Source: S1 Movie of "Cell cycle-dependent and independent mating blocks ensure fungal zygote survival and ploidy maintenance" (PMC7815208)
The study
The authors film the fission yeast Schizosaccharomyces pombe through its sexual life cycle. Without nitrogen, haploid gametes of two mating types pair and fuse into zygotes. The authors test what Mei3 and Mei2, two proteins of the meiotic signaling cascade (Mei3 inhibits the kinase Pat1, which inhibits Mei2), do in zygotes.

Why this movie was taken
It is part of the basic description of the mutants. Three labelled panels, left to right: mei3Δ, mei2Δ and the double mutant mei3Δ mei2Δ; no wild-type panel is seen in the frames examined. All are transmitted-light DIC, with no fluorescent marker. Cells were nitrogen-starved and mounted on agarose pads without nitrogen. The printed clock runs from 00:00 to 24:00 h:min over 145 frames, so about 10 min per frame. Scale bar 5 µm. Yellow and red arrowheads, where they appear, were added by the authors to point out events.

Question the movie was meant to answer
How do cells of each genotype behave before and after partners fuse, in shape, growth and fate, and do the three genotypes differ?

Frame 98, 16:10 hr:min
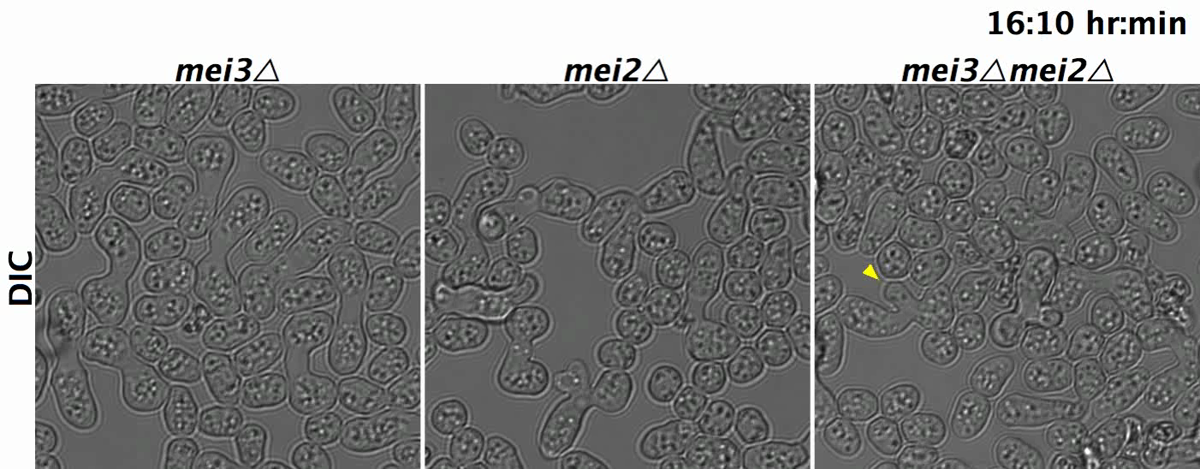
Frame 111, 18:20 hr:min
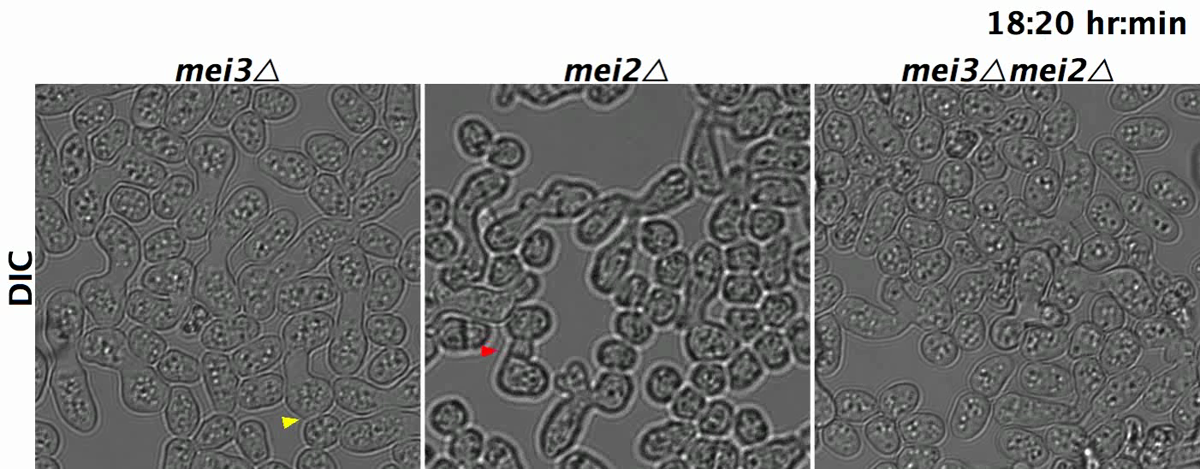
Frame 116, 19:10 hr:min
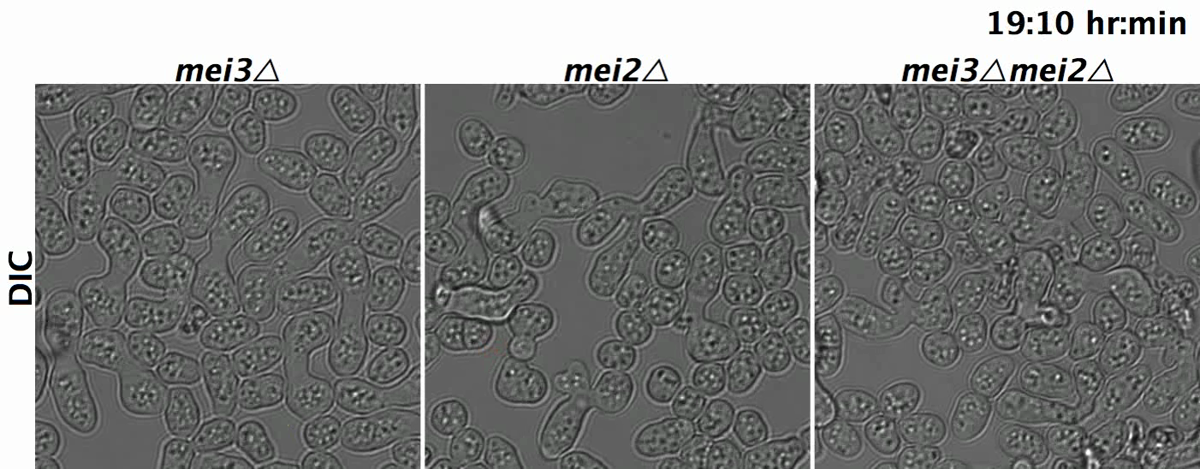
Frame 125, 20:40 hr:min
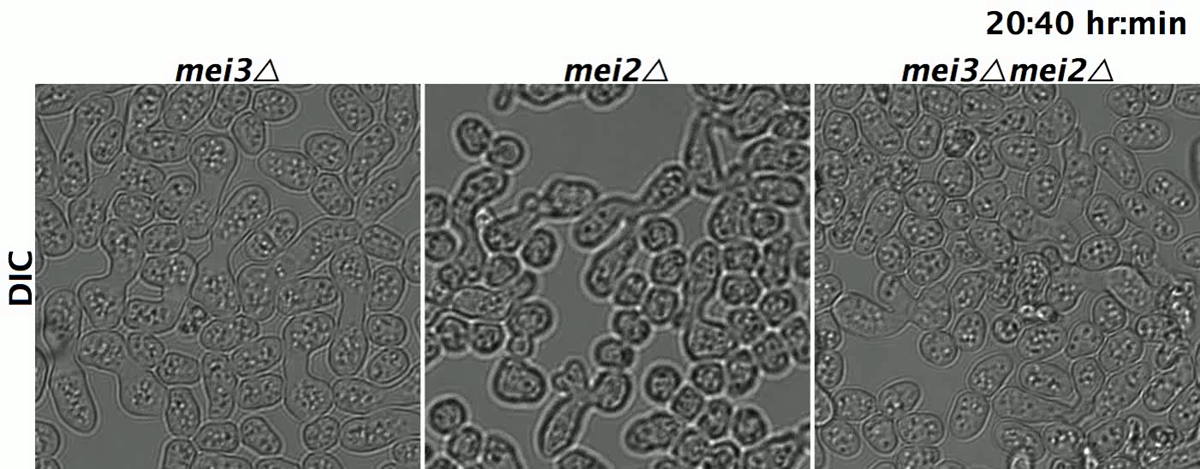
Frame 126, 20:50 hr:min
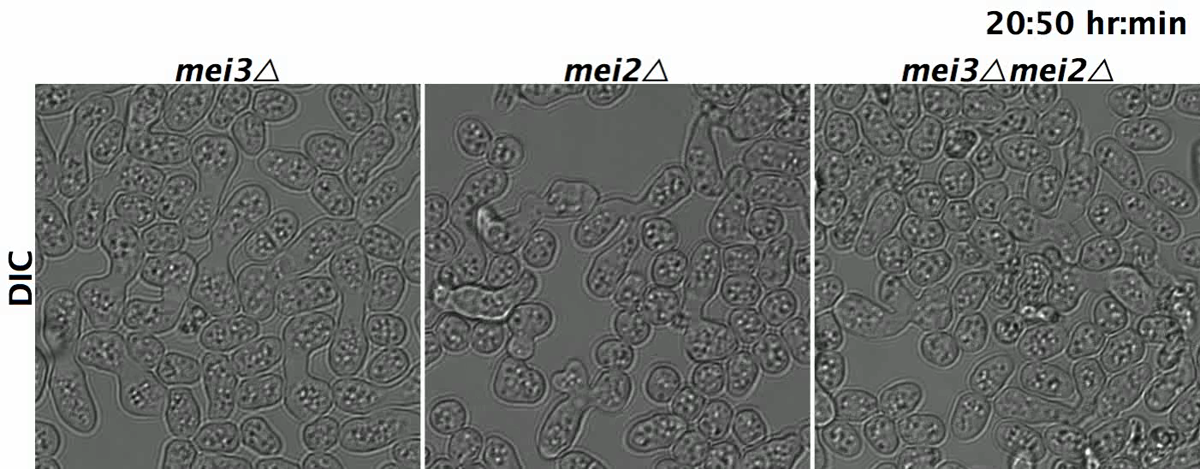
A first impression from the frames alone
A mei2Δ zygote septates and separates about 13 h after its gametes joined. Seen: the neck looks continuous from about 04:40 and is still open at 16:50. A faint line crosses it by 17:20, is a clear partition by 18:00, and rounded ends part by 18:30. A line this late favours a new septum over leftover mating wall. Inference: a zygote that cannot start meiosis has returned to mitosis-like division in starvation. That would need it to leave G1 although its starved parents normally arrest there. It may have fused and divided as a diploid, or partitioned two unfused nuclei.

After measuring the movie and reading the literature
Mated yeast unable to start meiosis divides instead
In this movie one fused pair of starved fission yeast lacking Mei2 built a new wall across its neck about 13 hours after joining and split in two; the authors report, count and picture this kind of event, apparently with this very cell.

When starved fission yeast mate, the zygote normally leaves the G1 arrest of its parents and enters meiosis. The question was whether one mei2Δ zygote in S1 Movie, unable to enter meiosis, builds a new septum and splits. What cannot be tested comes first: S1 is DIC only, so DNA, ring, nuclei and daughter ploidy are unknown for this cell.

The event is real, in 1 of 1 zygote named. Two touching cells open a smooth common neck between about 03:30 and 04:50. Line depth across the neck stays at 3.8 ± 2.2 grey levels in 51 in-focus frames. Apart from one isolated 9.6 at frame 100, it stays low until 17:10, then reaches 15.2 at 17:20 and 28.1 at 17:50. The same measure finds a neighbour's obvious septum, though over a noisy baseline. Rounded ends have replaced the line by 18:30. Focus and duplicated frames do not explain it.

The first reader named two results that would refute the reading, and sibling zygotes in S2 pass both. mCherry enters the dim lobe of both outlined mei2Δ zygotes before any ring (45 to 85 and 47 to 65 grey levels), though mixing stays incomplete. Myosin rings followed by a partition appear in 3 of 3 zygotes in the crop examined. In S10, 1 of 2 outlined zygotes shows replication foci, then one joined nucleus, then two nuclei and separated daughters. The necks at both S3 arrowhead sites also partition. The authors chose these fields, so they give no frequency.

Evidence that counts against a zygote-specific reading: unmated cells divide late in all three S1 panels, including a neighbour one hour earlier. In the mei2Δ field only this zygote of roughly seven was seen to divide. In mei3Δ, 0 of at least 7 did. Such numbers alone cannot separate the genotypes; the paper's counts of over 300 do.

The source reports all of it. The movie legend names dividing mei2Δ zygotes at the red arrowhead. Fig 1C's dividing row appears to be this cell. Fig 1B gives the frequency, 1D the ring, 1E the spindle. Figs 3, 4, 6 and S1, S3, S5 supply DNA content, diploids, replication and Pat1 independence. The cause, Mei3 driving G1 exit without Mei2, is the paper's conclusion and was not tested by me. The earlier view that mei2Δ blocks pre-meiotic S phase (PMC6170507) is what the paper revises.

Verdict: a correct observation, fully reported in the source; low interest as a new lead.

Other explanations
1. Leftover mating wall that never opened (about 2%): against, no stable line for 13 h in a smooth, continuous neck, then a flat line that splits into two rounded ends; mCherry crosses in both outlined S2 zygotes before the ring. For: lobes never equalise in S2, so the neck may restrict mixing.
2. Partition of two unfused nuclei (about 10% for this cell): not excluded here, no nuclear marker; against, the one dividing S10 zygote shows one nucleus before two, and the paper shows a spindle.
3. General late division in starvation, or nutrients from damaged neighbours (about 5%): for, an unmated cell next to the damaged edge zygote septates from about frame 99 and separates by about 118, and unmated cells also divide late in the mei3Δ panel (between frames 118 and 145) and in the double-mutant panel (between 70 and 87). Late division as such is therefore not special to mei2Δ zygotes. Against: 0 of at least 7 mei3Δ zygotes divided in the same movie, and the paper, with n > 300, finds division virtually absent without mei3.
4. Focus or arrowhead artefact (under 1%): checks.

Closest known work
PMC7815208 (the source, opened): same event, strain, apparently the same cell, and same interpretation; nothing is left as new. PMC6170507 (opened in part): states that mei2Δ is defective in pre-meiotic S phase in nitrogen starvation; this differs from the source, where about half of mei2Δ zygotes replicate and a third divide. PMC3673945 (not opened, abstract only): mal3 mutants enter meiosis before karyogamy is complete, giving twin haploid meiosis; relevant only to the unfused-nuclei rival.

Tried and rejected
Defocus, duplicate-frame and arrowhead artefacts. Persistent mating wall. A second septum between the round neck and the upper lobe: none seen in sharp frames, not measured. A link to damage of the touching edge zygote: one neighbour only, so untestable here, and late divisions of unmated cells elsewhere make it unnecessary.

